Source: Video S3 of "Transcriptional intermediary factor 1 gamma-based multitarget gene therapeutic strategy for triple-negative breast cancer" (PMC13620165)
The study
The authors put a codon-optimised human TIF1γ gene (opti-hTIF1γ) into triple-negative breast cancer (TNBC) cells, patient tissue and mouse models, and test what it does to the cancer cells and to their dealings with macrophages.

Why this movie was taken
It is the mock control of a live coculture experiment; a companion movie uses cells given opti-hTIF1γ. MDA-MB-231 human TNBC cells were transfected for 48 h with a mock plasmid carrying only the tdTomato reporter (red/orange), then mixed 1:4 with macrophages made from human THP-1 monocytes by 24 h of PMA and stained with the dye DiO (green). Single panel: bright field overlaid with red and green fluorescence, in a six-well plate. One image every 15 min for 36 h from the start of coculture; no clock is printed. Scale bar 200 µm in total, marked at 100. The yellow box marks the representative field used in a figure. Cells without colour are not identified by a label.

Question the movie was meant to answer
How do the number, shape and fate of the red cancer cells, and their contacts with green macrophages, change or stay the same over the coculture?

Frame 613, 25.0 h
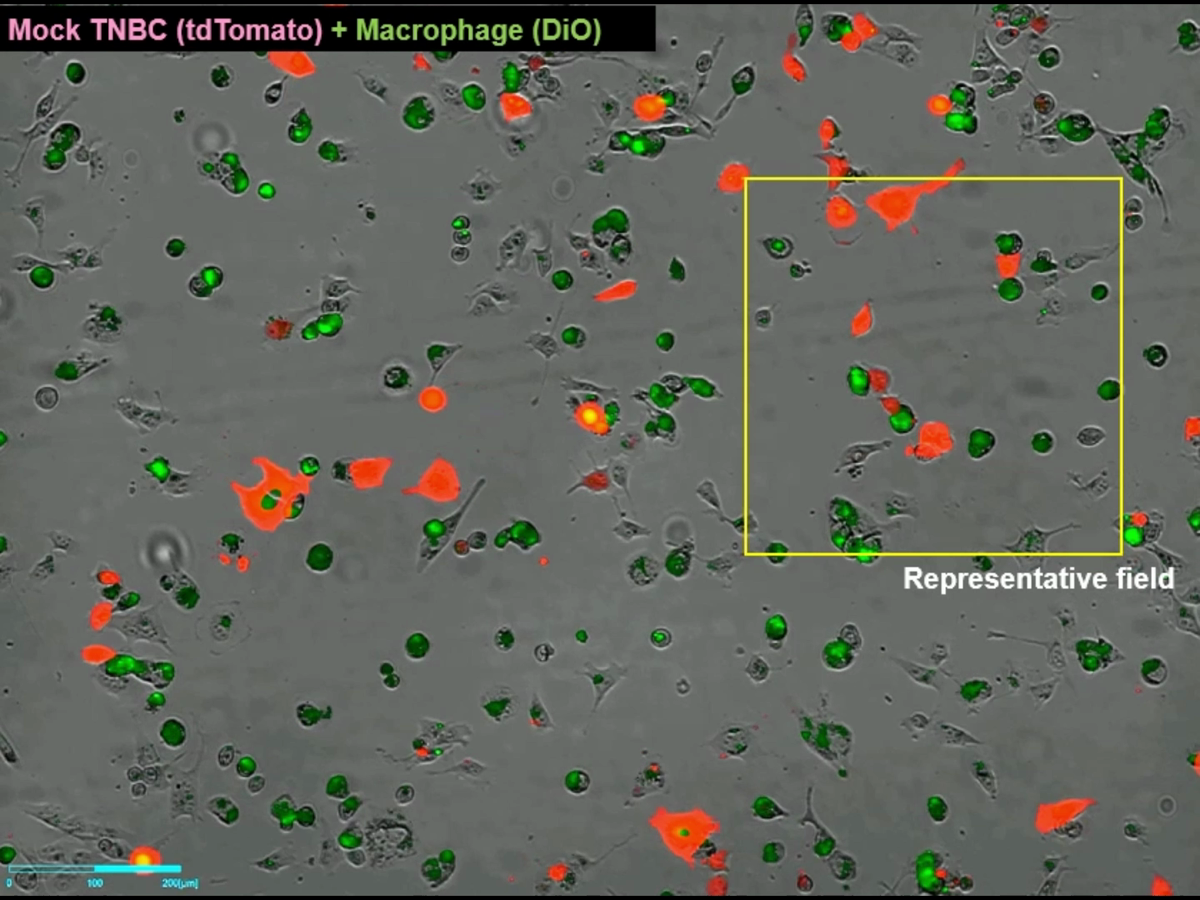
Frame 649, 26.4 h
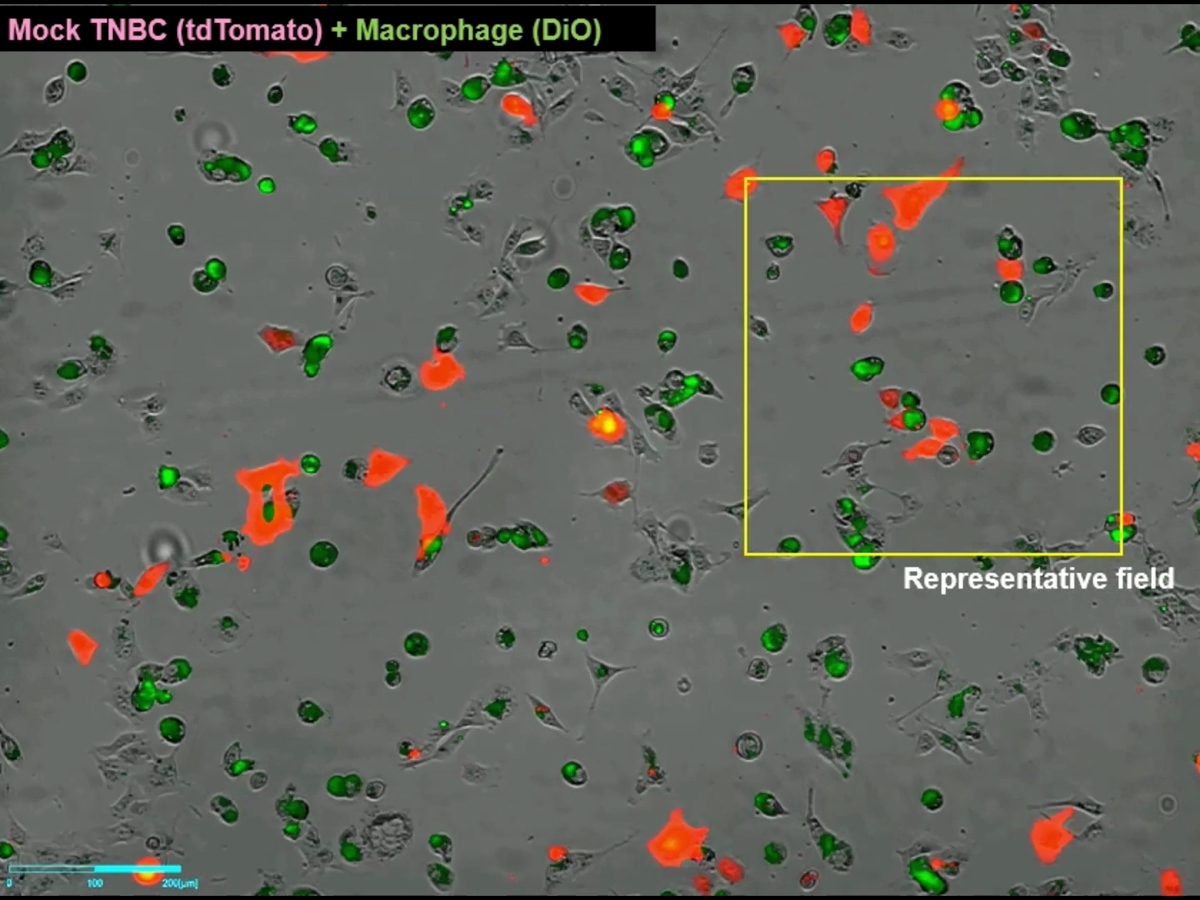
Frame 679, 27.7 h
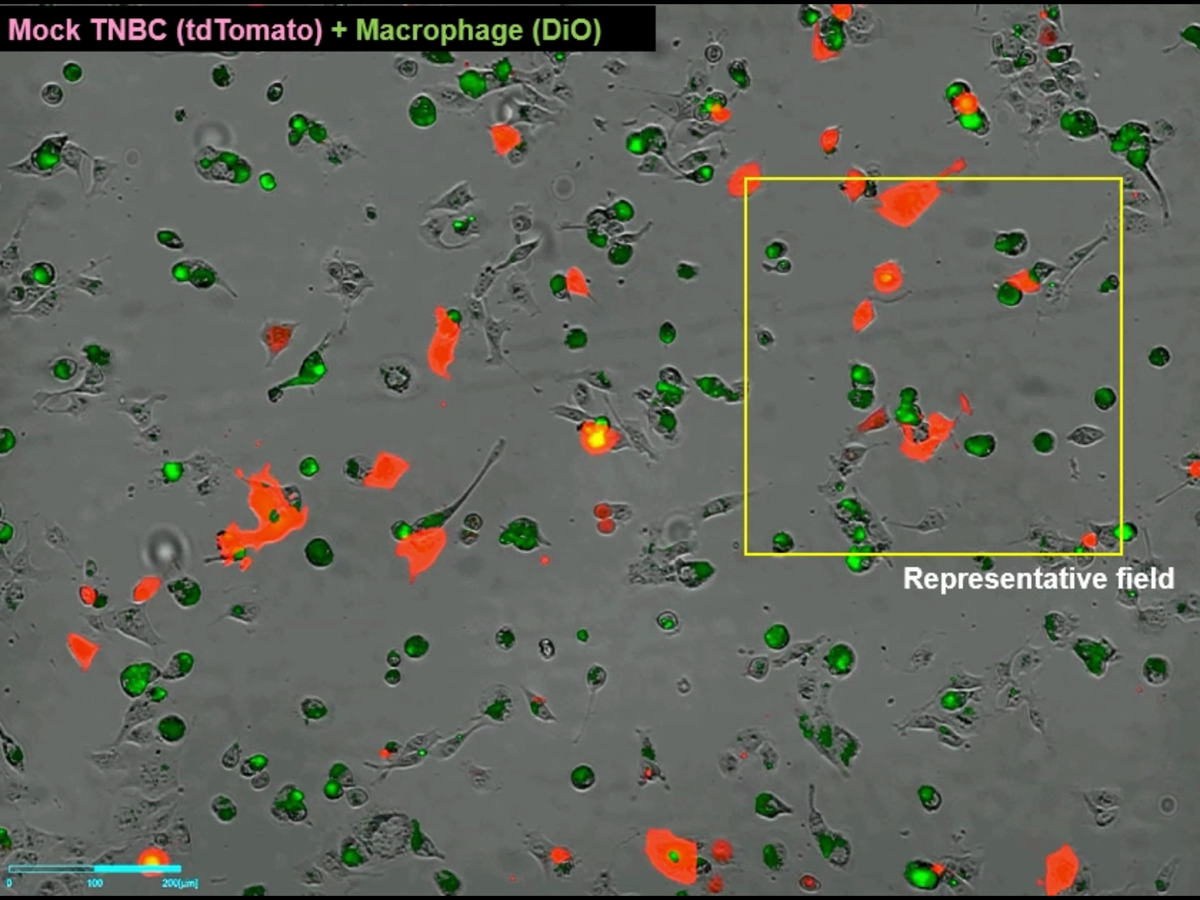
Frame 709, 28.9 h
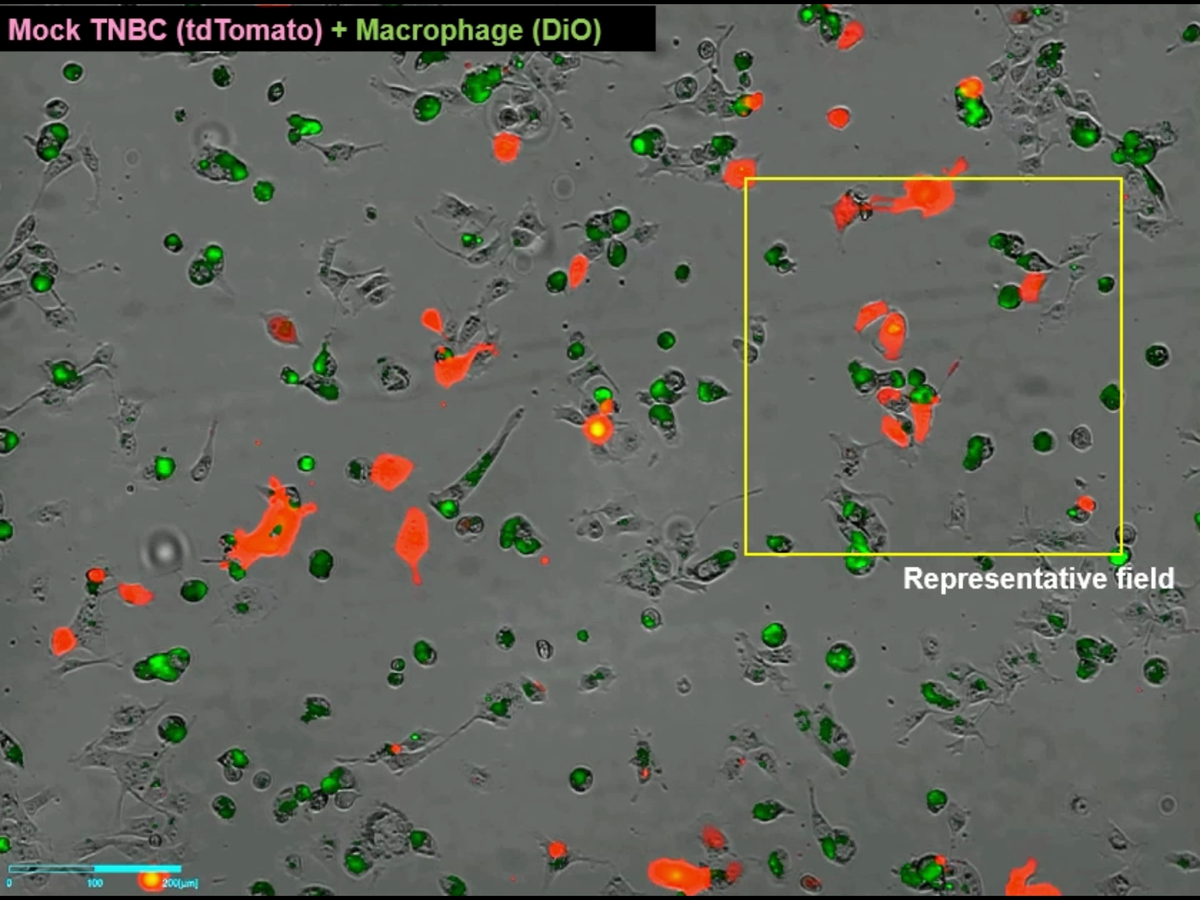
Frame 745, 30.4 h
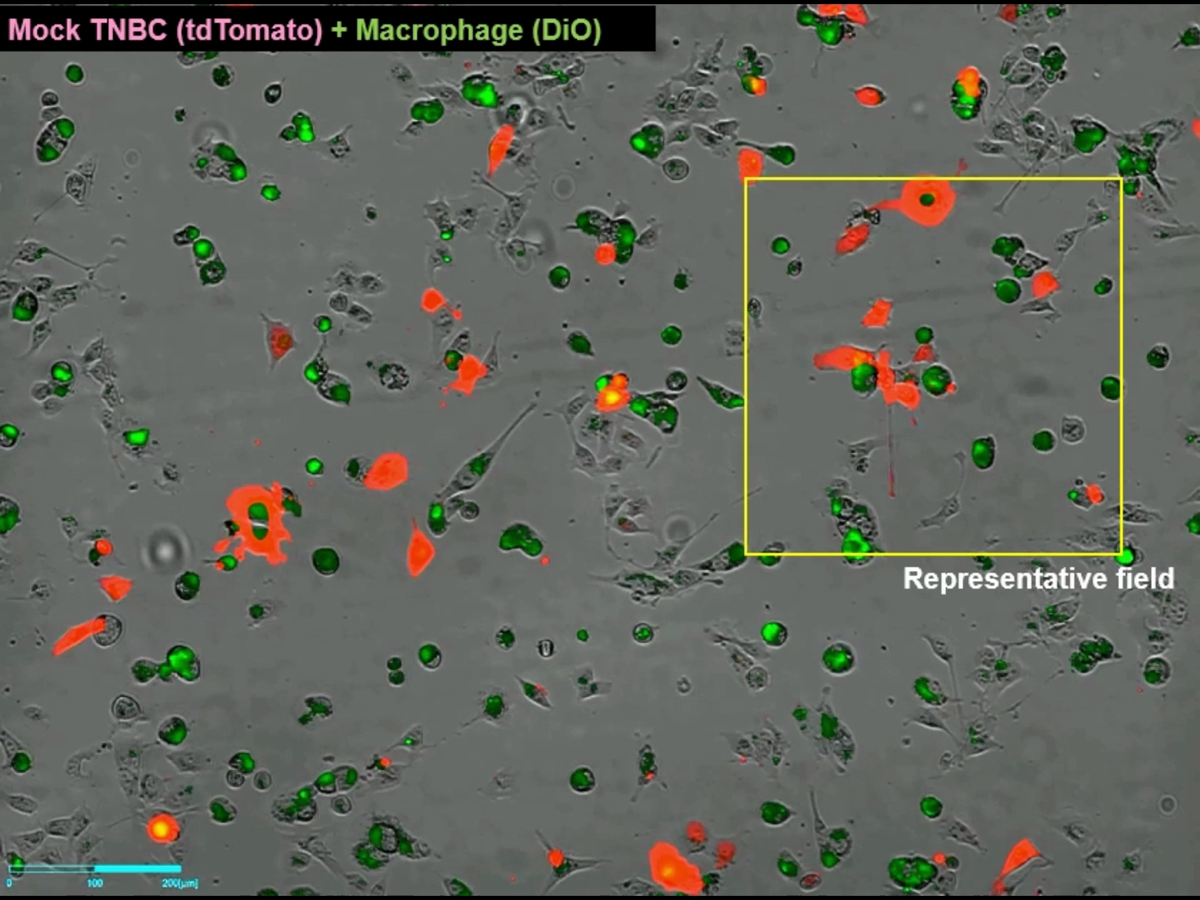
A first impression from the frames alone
Engulfment in steps: abrupt loss of half the area, hours of holding, then fading. Seen (with areas from the notes): the cell drops from about 1,100 to 540 µm2 between 25.2 and 25.5 h, shrinks slowly to about 250 µm2 by 31.8 h, lies within the macrophage outline at about 32 h and loses most tdTomato by 34 h. Inference: the sudden first step could be rupture, biting or apoptotic shrinkage, followed by slow uptake and digestion. This cell had an unusually strong reporter core, so expression stress may have made it vulnerable. The separate phases would allow killing and clearance to be timed independently.

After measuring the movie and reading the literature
Cancer cell collapses, then fades inside a macrophage
In the control coculture, one red breast cancer cell touching a macrophage lost half its visible area within 15 minutes, clung to that macrophage for about five hours, then overlapped its outline and lost nearly all of its red signal in under two hours.

Macrophages clear tumour cells either by killing them or by collecting cells already dying. The control movie of this coculture has one slow example whose stages can be timed. It cannot say what killed the cell: it has no z-stack, death marker or acid-stable reporter, so death, enclosure and digestion remain inferences. It is one cell, and none of five cells viewed in the treated coculture repeated the sequence.

The observation itself holds. A motile red cell lay compact beside a DiO-bright macrophage, with about 1,000-1,240 µm2 of red for some five hours. Between consecutive images at 25.2 and 25.5 h its red area fell from 1,120 to 546 µm2, then to about 420 µm2. Red elsewhere was flat and background unchanged; sharpness dipped slightly and recovered while the cell did not. No second red body appeared. Red is near saturation, so area stands in for signal.

For about five hours the remnant stayed on the macrophage as a dumbbell, shrinking slowly and travelling with it. By 30.9 h the two formed one disc. From 32.3 h red spread through that disc, fell by more than half in about 45 min and by about 90% by 34 h, while the green cell persisted.

I read this as collapse or death in contact, retention, then ingestion and breakdown (about 55%). Several measurements do not help. The macrophage was not clearly larger afterwards: 341-566 µm2 estimated for most images before, 533-667 after. Red briefly reached the rim again at frame 787, and a faint fleck lasted to the end. Another cell beside macrophages halved abruptly and re-spread, so a sudden drop does not prove death. Leakage through a ruptured membrane, a large bite, or overlap without enclosure remain possible; no red was seen in the macrophage just after the drop. Strong reporter expression as the cause is untested: one bright-cored cell followed to the end survived attached to macrophages, and three others match by position only.

In the treated movie, one cell dimmed before its fragments met a DiO cell and another clung for about ten hours and vanished without shrinking.

The passages of the paper I read report engulfment chiefly for treated cells and say mock cells were not efficiently phagocytosed. One control event does not contradict that. Phased death, uptake and digestion are known. What is left is one timed example, not a new mechanism.

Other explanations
1. Membrane rupture with leakage of tdTomato, then uptake of the remnant: 17%. For: instant loss with no fragment. Against: remnant stayed bright about 7 h.
2. Large bite or serial trogocytosis, then swallowing of the rest: 12%. For: loss during contact. Against: no red seen inside the macrophage just after the drop (2D only); described bites are about 1 µm (PMC12716991).
3. Live uptake (phagoptosis), step 1 being only rounding or retraction: 11%. For: a cell at macrophages went from 834 to 465 µm2 at frame 487 and red cells there re-spread. Against: the target was already compact and did not recover.
4. Overlap above or below the macrophage without enclosure, with fading after death: 5%. Not excluded without z. Pure focus or exposure change is unlikely, since the rest of the field is flat.
5. Division: under 1%; no second red body.
Expression stress: untested, not supported. Target had an orange core earlier (peak green 175-180 at 613-619) but did not meet the bright-core cut at 613. Of 10 objects meeting it, one was followed to 883 and survived attached to DiO cells; three more match bright cells at 883 by position only.

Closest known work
Nearest: PMC7612538 (passages opened): live tracking of apoptosis, macrophage binding, uptake and recruitment (about 5-7 min), acidification (about 25 min) and, after a lag, size loss of corpses, in fly embryos with reporter tests in Jurkat/J774 cells. Same: death, uptake and digestion as separate phases. Left as new: only one example with a hold of about 5 h, in a human TNBC/THP-1 coculture, without probes.
PMC5617392 (passages opened): U937 macrophages engulf live lymphoblasts, which then die. Differs: antibody driven, engulfed alive.
PMC9205596 (passages opened): staged phagoptosis in fly testis, degradation over about 2-5 h.
PMC12716991 (passages opened): target tension chooses trogocytosis or phagocytosis; apoptosis favours phagocytosis.
PMC4669775 (abstract only): macrophages take bites from adipocytes.

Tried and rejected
A bright-cored neighbour near (940,105) was checked as the possible target; it stays attached to DiO cells with its signal to the end. The halving detector gave 7 hits in 2,542 pairs in S3: 1 is this cell; 1 (287,60 at 625) is cut by the caption and 847 (204,61) probably is, from its position; 487 is a reversible retraction; 433 and two at 637 were not resolved, though the cell near (84,645) stayed full-sized. My first claim that the macrophage was larger after uptake was withdrawn: the ranges overlap. A check returned nothing and was rerun as a check. S2 was not opened. S1 was run through the detector only, not viewed.

